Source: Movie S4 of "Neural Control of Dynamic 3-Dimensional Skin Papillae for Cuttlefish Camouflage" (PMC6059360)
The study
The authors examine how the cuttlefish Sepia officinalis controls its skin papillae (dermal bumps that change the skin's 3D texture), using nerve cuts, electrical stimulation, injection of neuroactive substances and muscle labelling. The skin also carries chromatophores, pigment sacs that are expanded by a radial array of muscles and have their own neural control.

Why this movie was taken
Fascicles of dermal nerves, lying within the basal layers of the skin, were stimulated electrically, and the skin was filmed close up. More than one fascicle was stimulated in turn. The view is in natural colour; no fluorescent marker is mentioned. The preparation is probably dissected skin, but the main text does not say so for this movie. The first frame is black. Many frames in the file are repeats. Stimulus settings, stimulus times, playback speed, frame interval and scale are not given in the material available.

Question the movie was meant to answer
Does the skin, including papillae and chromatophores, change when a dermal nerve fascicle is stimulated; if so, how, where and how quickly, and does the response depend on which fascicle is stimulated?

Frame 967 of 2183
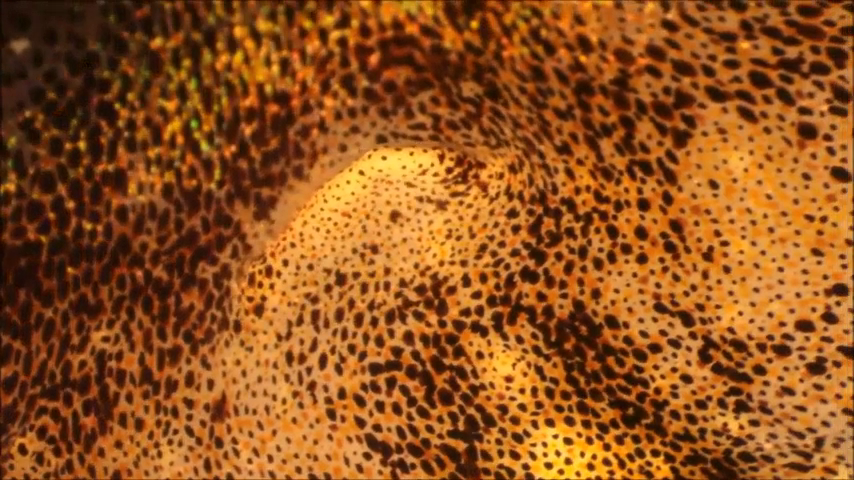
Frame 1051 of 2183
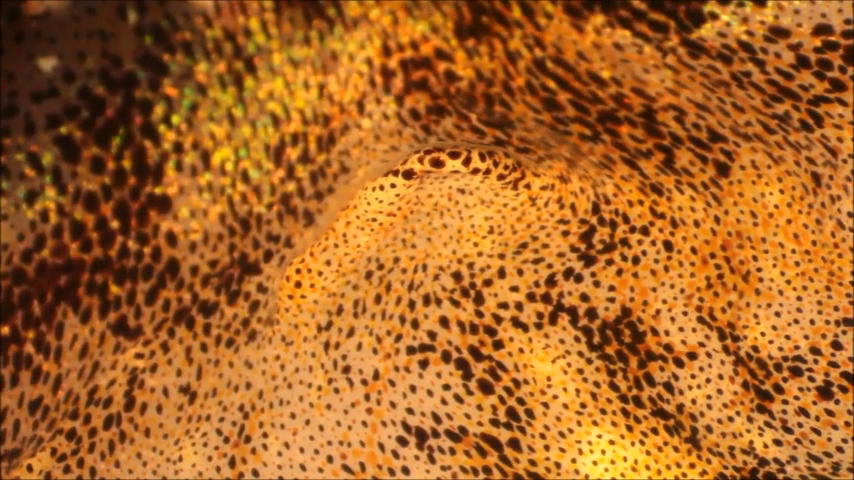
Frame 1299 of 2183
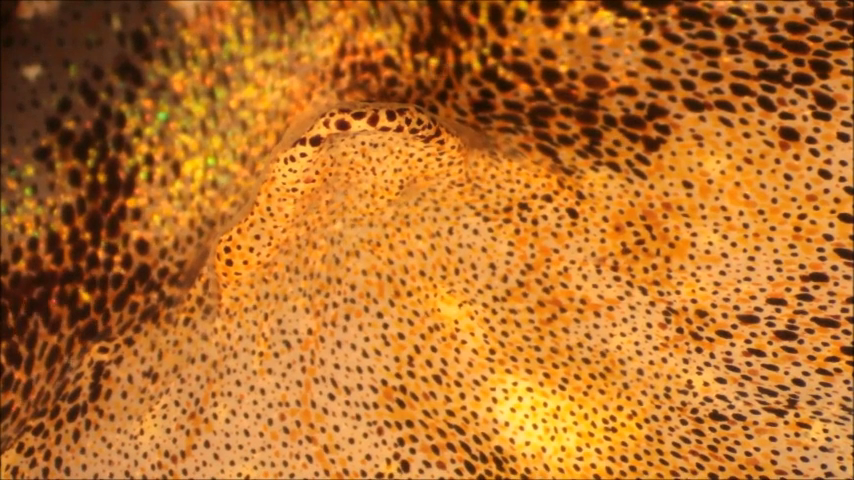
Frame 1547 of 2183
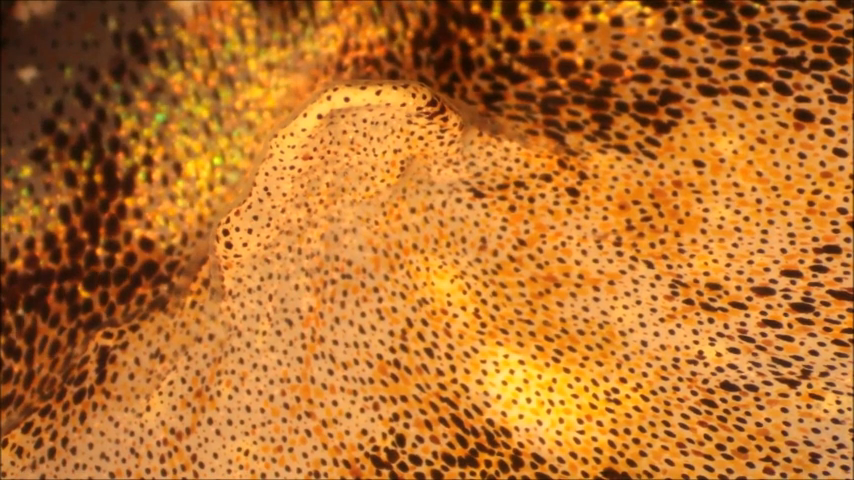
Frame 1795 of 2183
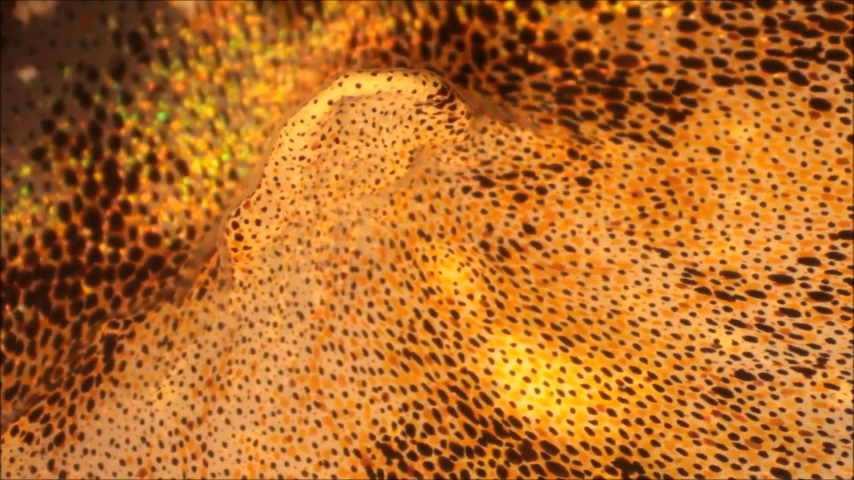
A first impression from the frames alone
A small round spot of dense orange with crowded dots appears during the second drive and fades after it. Seen: a roughly circular, darker orange spot with closely packed small brown sacs stands out from about 1051-1112, is clear at 1281-1563, weakens by 1732-1844 and is not distinct by 1901, when surrounding orange sacs have also shrunk. The earlier notes describe only a general orange wash here. Inference: it could be a compact orange motor unit, or a second, small papilla whose concentric dermal muscle is gathering the skin and packing its chromatophores. Crowding of brown dots that are not themselves expanded would favour local contraction. No height is visible.

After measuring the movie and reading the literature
Stimulated cuttlefish skin shows small orange spot
In one cuttlefish skin preparation, a small round patch turned deep orange during what the authors describe as nerve stimulation, probably because orange pigment sacs opened there, since bunching of the skin is too weak and too slow to reverse to explain the colour.

Cuttlefish skin carries brown sacs and paler orange ones in the same sheet, each opened by its own radial muscles. The first reader saw a round, dense orange spot right of the papilla during the second stimulation, and asked whether it was an orange motor unit or a second papilla gathering the skin. It is one spot, in one drive of one preparation.

The spot is real. With 313 brown sacs as skin landmarks, its core is no more orange than a surrounding ring before the drive, becomes more orange by about frame 969 (not 1051), stays so to about 1857 and is level again by about 1921. It ranks first to fifth among roughly 250 overlapping discs for local orange excess.

The crowding is not confirmed. Brown sacs are spaced as in the ring, 16.1 against 16.1 px at 1297, and area per sac is no smaller. The skin contracts broadly, to about 0.75 of its later area in the core and 0.80 in the ring at 1297, with a local extra of only 5-13% through most of the drive.

Contraction does not account for the colour. Squeezing frame 1921, after the colour had gone, into the geometry of 1841, and thickening its pigment to match, predicts no spot; 18 of 18 core sites are more orange than predicted. When the drive ends the colour leaves first: at 1905, 23% of the excess remains but 75% of the contraction.

Other measurements narrow the claim. The ring also exceeds the prediction (63 of 90 sites at 1841), so the spot is a peak in a wider orange response. Followed one by one, 10 of 16 core orange sacs were larger at 1841 than at 1905, too few to settle it, and core sacs were only slightly larger than ring sacs (117 against 102 px). A locally higher number of orange sacs is therefore not excluded. Brown sacs did not expand (0 of 13 grew), but most shrank about as much as the skin, in the ring too, so active closing is not shown beyond a few sacs.

The best explanation is strong local expansion of orange sacs. That nerve axons drive it is inferred; a single motor unit is untested, and height cannot be seen. A papilla as main cause is unlikely.

The paper does not describe the spot and its panel is cropped around the papilla, but it states that dermal nerves carry chromatophore motoneurons. Compact motor units and single-colour innervation are already described for Sepia. This is an ordinary example, not testable in the two other movies opened.

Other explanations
A. Second small papilla or concentric dermal muscle gathering the skin. For: extra contraction of 5-13%, reversible; nearby local area minimum 0.56 at 1297 and 0.64 at 1841 at (635,257), below the spot centre. Against: brown dots no denser than the ring; compression with thickening predicts no spot in 18 of 18 sites; colour and area part at offset; for contraction the spot ranks only 67th of 260, 41st of 252, 23rd of 256; no bright tip seen. As main cause about 5%; as a small accompaniment about 40%. Height cannot be tested here.
B. Pull of the orange sacs' own radial muscles producing the slight local shrinkage. The core/ring area ratio recovers with the colour (0.93 at 1857, 0.98 at 1921). Untested, about 30%; compatible with the main explanation.
C. Locally more orange sacs, so uniform drive looks like a spot. Gains some weight from the near-equal sac areas (117 vs 102 px) and from counts per brown dot of 1.1 vs 0.7 at 1921; against, 0.9 vs 0.9 at 2101 and 0.6 vs 0.7 at 2177, where small sacs are near the detection limit. As the reason for the spot's shape about 20%; sacs must still expand.
D. Fixed pigmentation: excluded as a visible patch at 953 and 2101.
E. Exposure, focus or splice artefact: about 1%; the patch moves with tracked skin for hundreds of frames.

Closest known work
PMC13345625 (opened in passages) is nearest: putative Sepia officinalis chromatophore motor units, 90% under 14 chromatophores and some up to 30, geometries including compact local groups; it says motor neurons innervate chromatophores of the same colour, consistent with Dubas and Boyle 1985 and Reiter et al. 2018 (cited there, not opened), and notes independent control of yellow chromatophores. Same: compact, colour-selective local activity. Differs: spontaneous deformations and single-cell stimulation in Euprymna, not dermal-fascicle stimulation with contraction separated. PMC12303566 (opened in passages): the tracking and clustering pipeline. PMC6059360 (source, opened): dermal nerves carry chromatophore motoneurons. Left as new: only one illustrated example under dermal-fascicle stimulation, with contraction measured separately.

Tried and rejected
Narrowed after checking: an earlier claim that brown sacs in the spot actively close while orange ones open. Two identified sacs (105, 130) shrank from about 320 to about 30 px and later regrew, but most core and ring sacs shrank only about as much as the skin did. From 1841 to 2101, 11 of 17 core sacs and 31 of 83 ring sacs grew >25%. Direct following of orange sacs is limited by merging (10 of 16). Counting sacs at rest was detection-limited. First two analysis runs gave no output. No spot in the first clip, skin probably out of field. Other movies unsuitable. The core contraction value at 1929 in a check jumps out of trend and was not used. Literature searches found nothing closer than the papers listed.

